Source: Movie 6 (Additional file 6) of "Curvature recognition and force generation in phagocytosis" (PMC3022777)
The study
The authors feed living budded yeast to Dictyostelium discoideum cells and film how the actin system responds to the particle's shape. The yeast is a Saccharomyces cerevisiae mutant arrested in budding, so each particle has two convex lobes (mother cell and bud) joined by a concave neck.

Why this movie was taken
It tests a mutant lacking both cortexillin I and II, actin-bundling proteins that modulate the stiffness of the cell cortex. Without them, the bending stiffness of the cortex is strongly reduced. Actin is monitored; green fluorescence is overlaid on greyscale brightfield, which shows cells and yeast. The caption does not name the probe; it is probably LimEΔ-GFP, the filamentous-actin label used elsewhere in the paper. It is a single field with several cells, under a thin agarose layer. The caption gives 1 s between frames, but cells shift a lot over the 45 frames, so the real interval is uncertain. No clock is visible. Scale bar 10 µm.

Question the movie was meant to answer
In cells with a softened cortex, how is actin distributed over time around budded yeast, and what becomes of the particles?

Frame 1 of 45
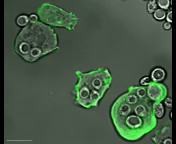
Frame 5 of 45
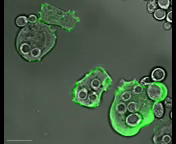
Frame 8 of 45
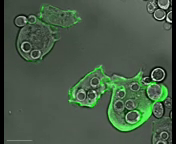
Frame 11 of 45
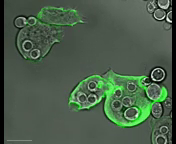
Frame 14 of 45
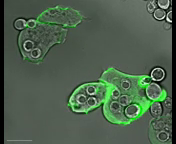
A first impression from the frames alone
Uptake goes with particle mobility: the engulfed yeast is drawn inward, while the failed targets stay fixed in a cluster. Seen: the small lobe, its large neighbour, the older captured body and the oval outside yeast keep nearly the same positions relative to each other and the field throughout, although the large cell changes shape and moves around them. The successfully engulfed yeast travels several micrometres into its cell from about frame 16. Inference: the failed cups may be working on yeast stuck to each other, the glass or the agarose, so that mechanical load rather than the concave neck or the mutation limits them. Mobility could also simply be a consequence of success.

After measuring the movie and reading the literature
Swallowed yeast moved; failed targets barely moved
In this film the one budded yeast swallowed whole travelled about 5 micrometres while the two targets the amoeba failed to swallow moved less than half a micrometre, but in the paper's other films a movable yeast was cut in two and another was swallowed whole while hardly moving, so whether sticking caused the failures is untested.

Whether sticking caused the failed uptakes cannot be tested here: that needs tethered and free budded yeast. The test available, yeast movement at the neck stage across movies, is mixed.

Amoebae feeding on budded yeast must pass the narrow neck, bite there, or let go. The first reader saw that, in cortexillin-deficient cells, the swallowed yeast moved inward while failed targets stayed fixed, and suggested that anchoring limited uptake.

The core contrast is real but small: one swallowed yeast against two failed targets, in two cells. Measured against a still yeast group, the failed targets move at most 0.42 um in 45 frames and the swallowed one about 5 um, while phagosomes in the failing cell travel up to 10 um. In equal 15-frame windows the figures are 0.14-0.22 and 3.61 um. Some details were wrong. The older captured body moves over 4 um and ends mostly outside; the oval yeast shifts about 0.9 um; the swallowed yeast moves from about frame 11, not 16. A brightfield change at frames 14-15 prevents timing entry by halo loss.

Other movies split. In S1, two near-still targets gave no whole uptake in three attempts: two releases and one severing. With Movie 6 this makes 0 of 5 attempts on 4 near-still targets. Against this, a mobile target in S2 was bitten in two. In S3 a stalled yeast was then swallowed while its outer lobe moved only 0.15 um net and 0.67 um at most, touching other yeasts. In S4 whole uptake went with 1.5 um. Mobility is not sufficient, and large travel is not necessary. S2 and S3 lack a fixed reference, and their values carry that uncertainty.

Motion before clear enclosure in Movie 6 shows that travel is not only a result of success, but a pulling cup moves its own particle, and the two cells differ in load, brightness and contacts.

The paper anticipates the idea. Fig 1b plots a stationary outer lobe beside a mobile inner one, and the Discussion names tight attachment as a reason to release. Figs 2 and 3 show the compared events without plotting yeast movement. Macrophages likewise must lift surface-bound bacteria before engulfment.

Verdict: a real local difference and a caution against reading the failed cups as a mutant defect, which the authors do not do. What is new is only the numbers. The cause is untested.

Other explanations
1. Mobility is a consequence of success (about 0.3). For: most travel comes after frame 14 and an enclosed lobe is carried by the cell; Fig 1b shows a lobe becoming mobile once freed inside. Against: 1.7 um of travel precedes clear enclosure.

2. Ordinary cup-state switching: arrest at the neck, then resume, sever or release, independent of anchoring (about 0.3). For: the paper describes it; S3 switched from arrest to uptake (Fig 2b) without a large displacement; S2 was severed although mobile. Against: does not explain why the Movie 6 targets did not shift, but is compatible with it.

3. Effective target too large because the yeasts form a chain (about 0.15). For: they touch throughout. Against: no clear size difference of single lobes, dark-rim diameter about 5.2 um for the neighbour (likely underestimated, irregular outline) and 5.4 um for the swallowed mother. The small lobe could not be sized; the rim fit failed among touching yeasts.

4. Different cell state (not weighted, cannot be excluded): one winning and one losing cell. The losing cell is brighter, holds about five yeasts to the other's two, and presses on a neighbouring cell.

5. Tracking or drift artefact in Movie 6 (under 0.05): reference within 0.25 px; under 0.2% of pixels saturated in green.

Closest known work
Nearest opened: PMC3022777 (source). Same: stationary outer lobe against a mobile inner lobe (Fig 1b), and tight attachment named as a reason for release. Differs: no tracking of Movie 6, no comparison of mobility with outcome.

PMC3791455 (opened, passages): macrophages and surface-bound E. coli; filopodial contact alone did not displace bacteria, and engulfment follows lift-off by a lamellipodium. Same: attachment is a barrier to engulfment. Differs: phagocyte, target, no neck.

PMC12716991 (not opened; search result only): target cortical tension biases trogocytosis against phagocytosis. Same: target mechanics affects partial or whole uptake. Differs: tension, not anchoring.

PMC10562373 (not opened; search result only): Entamoeba digests biofilms too large to engulf. Same: aggregates resist uptake. Differs: mechanism.

Left as new: only the displacement numbers for Movie 6 and the mixed comparison with S1-S4. Searches covered open PMC titles and abstracts only.

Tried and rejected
Stage drift in Movie 6: rejected. 'Older captured body is fixed': rejected. Timing entry by halo loss: rejected because of the frame 14-15 brightfield change. Simple rule that mobility predicts whole uptake: rejected by S2 and weakened by S3. Single-lobe size: no clear difference; first rim fit unreliable. Elastic tugging of the cluster: x only, near resolution, not claimed. Raw displacement in S2 and S3 is uncertain because the surrounding yeasts also move; S3 left-yeast and late S2 top-mother tracks dropped for low correlation. S4 tracks have modest correlation (median 0.76 bud, 0.63 mother). Mutant against wild type: no rate comparison possible from one field.

